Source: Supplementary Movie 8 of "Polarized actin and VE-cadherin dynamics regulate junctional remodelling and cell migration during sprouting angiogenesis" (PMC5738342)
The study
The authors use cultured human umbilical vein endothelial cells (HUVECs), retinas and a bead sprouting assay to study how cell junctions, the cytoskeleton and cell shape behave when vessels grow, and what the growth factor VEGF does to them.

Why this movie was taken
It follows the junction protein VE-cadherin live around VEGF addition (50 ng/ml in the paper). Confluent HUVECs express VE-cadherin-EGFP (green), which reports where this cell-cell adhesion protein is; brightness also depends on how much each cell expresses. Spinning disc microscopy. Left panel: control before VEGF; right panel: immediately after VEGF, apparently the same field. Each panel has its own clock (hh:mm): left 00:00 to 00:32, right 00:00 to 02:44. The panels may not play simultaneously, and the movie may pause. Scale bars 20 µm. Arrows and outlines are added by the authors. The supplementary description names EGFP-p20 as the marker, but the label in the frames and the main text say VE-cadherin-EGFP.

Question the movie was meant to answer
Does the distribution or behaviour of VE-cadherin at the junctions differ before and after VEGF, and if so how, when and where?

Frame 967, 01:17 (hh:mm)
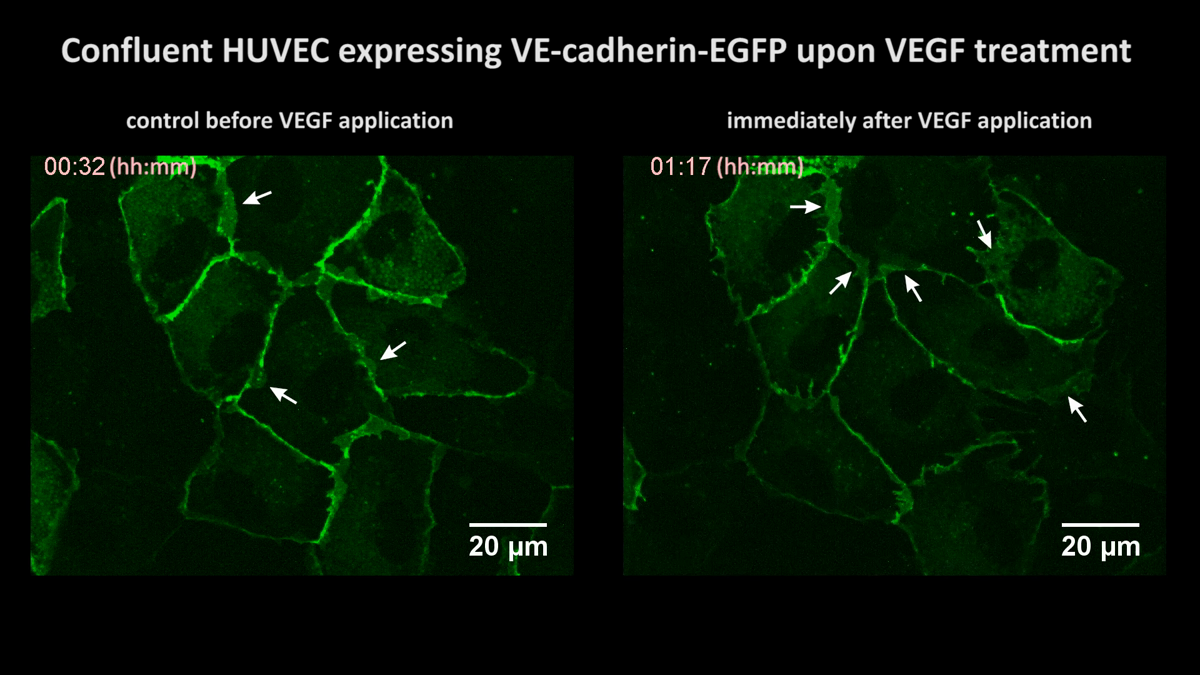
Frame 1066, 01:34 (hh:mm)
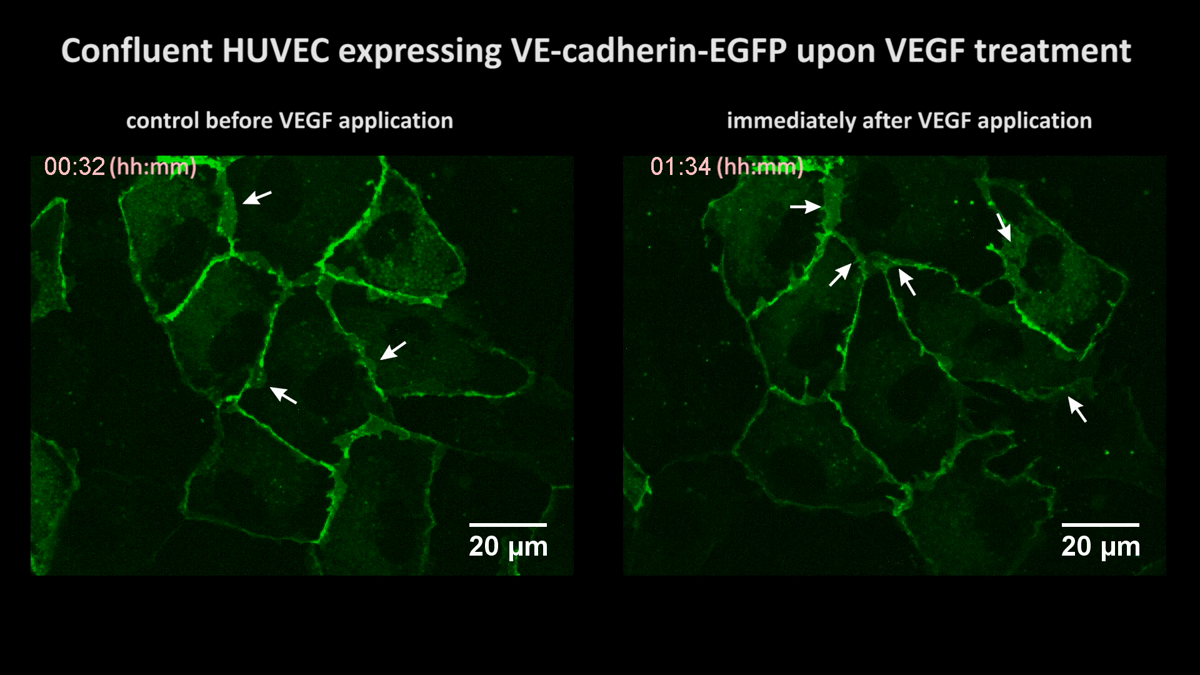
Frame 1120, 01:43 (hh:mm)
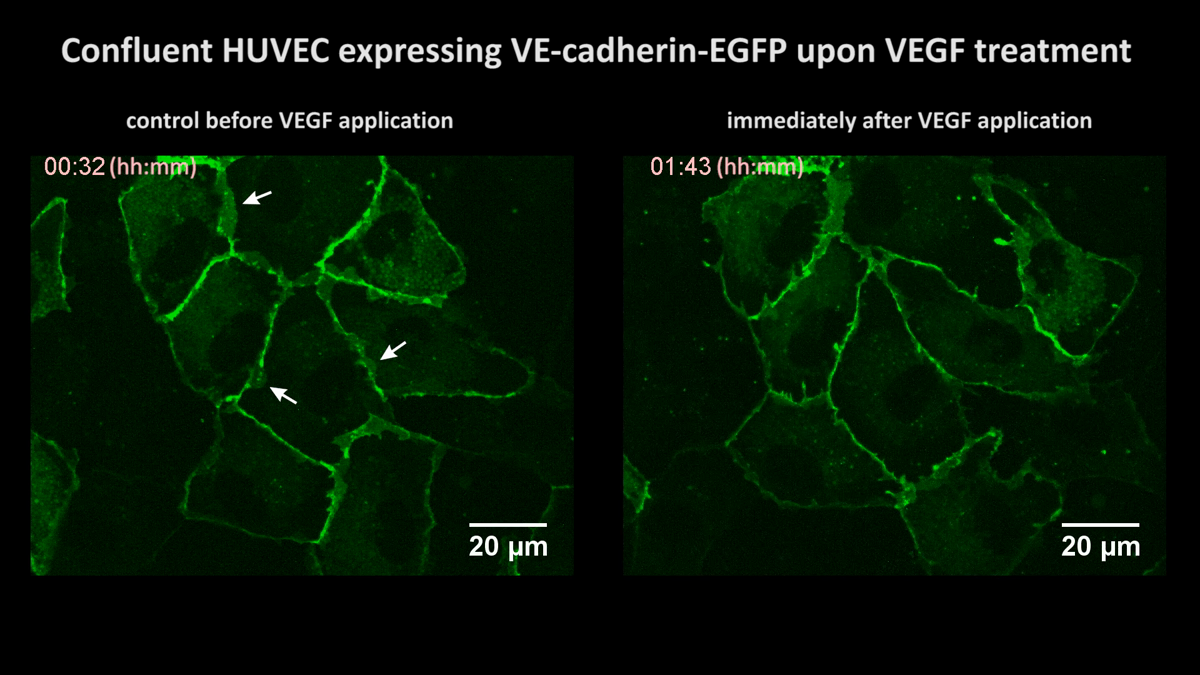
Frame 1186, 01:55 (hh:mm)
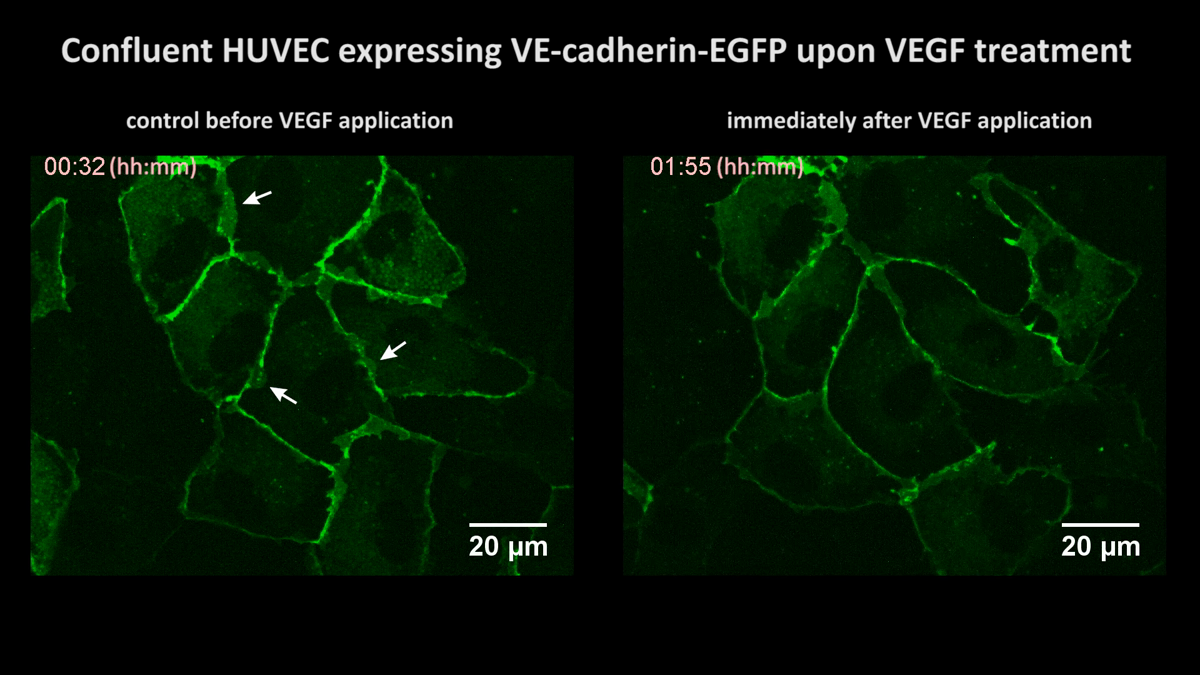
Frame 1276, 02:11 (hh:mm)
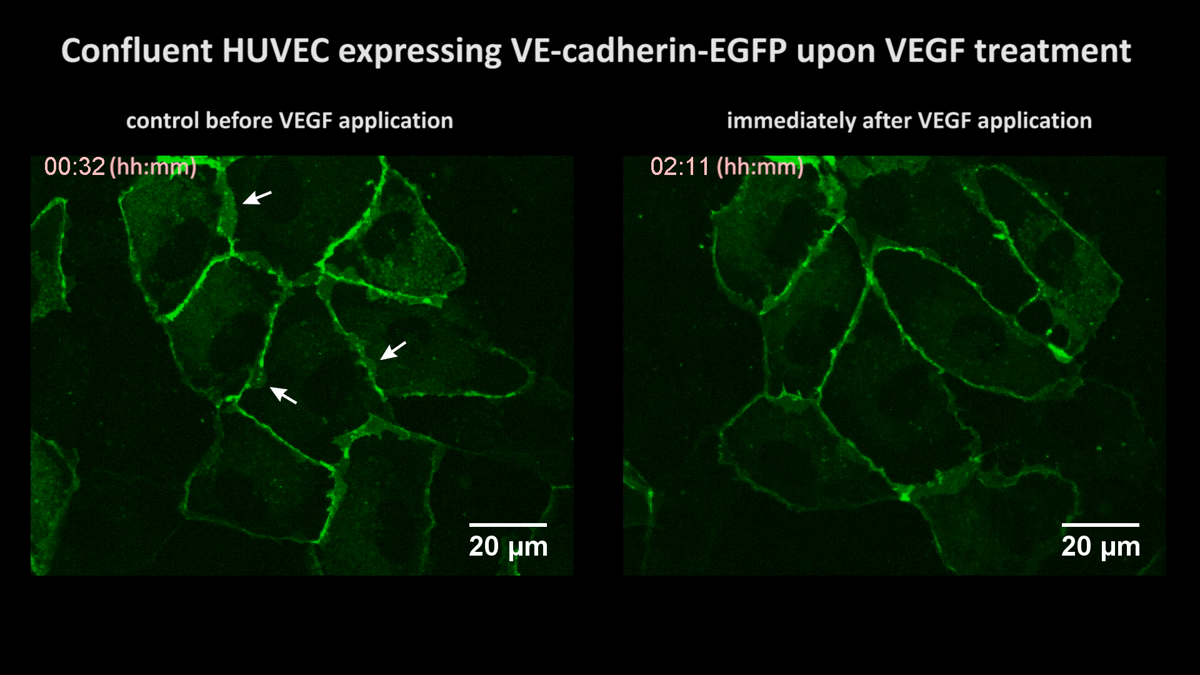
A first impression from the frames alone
Two labelled cells lose a long shared junction from one end while a dim cell may wedge between them. Frames: the shared border is long and continuous at the start. A VE-cadherin-rimmed loop appears at its end from about 01:12, opens into the dim cell's territory by about 01:39, and further openings separate the border from 01:47. One bright cluster and an upper strand remain, the strand parts at 02:30 to 02:33, and a thin link is left at 02:44. Inference: the junction unzips through successive loops and tethers, and the dim cell may fill each loop as it opens. The repeated loop-then-break sequence is more specific than simple retraction. A true gap remains possible.

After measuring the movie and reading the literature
A cell border opens through successive small holes
In one border of one movie recorded after VEGF, two neighbouring vessel-lining cells lose most of a roughly 40 µm shared contact as small holes open in it and the strands between them thin and break, although one hole closes again.

What cannot be tested comes first: the movie has no membrane marker, permeability tracer, force measurement or matched untreated control. Cause, tension, a true gap and the dim cell's role stay open.

What is seen, in one border of one movie: a long contact between two VE-cadherin-EGFP-labelled HUVECs is taken apart piece by piece. At about 1:12 after VEGF a small dark hole, partly rimmed by VE-cadherin, appears at the left end. It grows from about 4.5 to 40 µm², its tether thins, and it opens at about 1:36. From about 1:45 pinholes appear inside the border, separate around a bright plaque and give a second loop that reaches 96 µm². Its upper strand parts at 2:31-2:33, and a thin link is left at 2:44. The third loop shrinks and closes at about 2:20 instead of breaking. Two of three loops thus end by breakage and one by re-closure; the process is not a pure unzip. The border shortens from about 44 to 4 µm between 1:09 and 2:11, with hand-placed ends and a signal that falls unevenly.

Does the dim cell wedge the cells apart? Grey levels cannot say. Rim brightness is mixed. On the upper-cell side of the second loop there is little rim for about 30 min, then a strong one after the strand parts (20 grey levels above cytoplasm at 2:33, 83 at 2:44; mature dim-cell borders give 30-83). That suggests contact loss first and new contact later. But the elongated cell's edge sharpens while the loop is still closed, and neither edge of the first loop gains a rim within about 8 min of opening. Edge compaction could also make a rim. I therefore leave the order undecided.

None of four other movies opened shows the sequence; only two carry VE-cadherin-EGFP at usable size, and the ROCK-inhibitor movie has one hole in a contact plaque, a partial resemblance. The 32-minute pre-VEGF panel cannot show whether VEGF matters.

The source paper uses this movie for invaginations, vesicles and plaques, and mentions junction disintegration and small gaps in general, without this event in the text and figures examined. The nearest paper opened, PMC6497229, already shows gaps opening at vertices and borders in VE-cadherin-GFP HUVECs. What remains new is a single, well-resolved border followed through holes, strand breaks and one re-closure. A membrane dye in all cells with a permeability tracer would settle the order.

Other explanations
1. The dim cell is already under or beside the contact and fills each loop as it opens (first reader's idea). For: final pocket continuous with its territory, late rims, elongated-cell rim forming while B is closed. Against: little rim on the upper-cell side for about 30 min. Grey level undecided: loop interiors 15-18, nearby dim cell 17-20, right-hand dim area 14-15, no step when B opens (17.3-17.7 before, 15.9-18.6 after), with a left-right gradient. About 35%.
2. Bare gaps throughout, dim cell never enters. Against: late rims. About 10%.
3. Late rims are compaction of a retracting edge, not new contact. Not excluded; compatible with any of the above; no free-edge control at usable resolution.
4. Only VE-cadherin moves while membranes still overlap. Against: labelled cytoplasm of both cells is missing from the holes. About 5%; the remaining 10% is unassigned.
5. Drift, splice or display artefact: rejected.

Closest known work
Nearest: PMC6497229 (opened, passages): spontaneous gaps in VE-cadherin-GFP HUVEC monolayers, mostly at three-cell vertices and also at two-cell borders, modelled as force-dependent bond breakage. Same label, cells and kind of opening. Left as new: one VEGF-treated border followed through successive holes, strand breaks and one re-closure. 
PMC7815704 (opened, passages): JAIL review; JAIL close spontaneous gaps. Same: opening and closure. Differs: no border-loss sequence in the passages read.
PMC6119192 (opened, passages): zebrafish endothelial rearrangement by junction-based lamellipodia with integrity kept. Differs: junction elongation, not separation.
Not opened, abstracts only: PMC12454053 (gap/JAIL cycling with TNF-alpha), PMC4947187 (asymmetric pulling on junctions).

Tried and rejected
Grey level inside loops as a test for the dim cell: difference too small, confounded by gradient and blur. Tracker settings in a check lost loop A; a check segmentation found it. The ratio form of the rim measure is insensitive where cytoplasm is bright and failed in one control frame (-160), so I use rim minus cytoplasm from the same output. Loop A tether profile after opening is contaminated. Border length before 1:09 cannot show early shortening. Scratch movie as free-edge control: seen only by eye, resolution too low. Splices: none. First-draft claim that rims appear only after the strand parts: withdrawn, since one edge sharpened before.

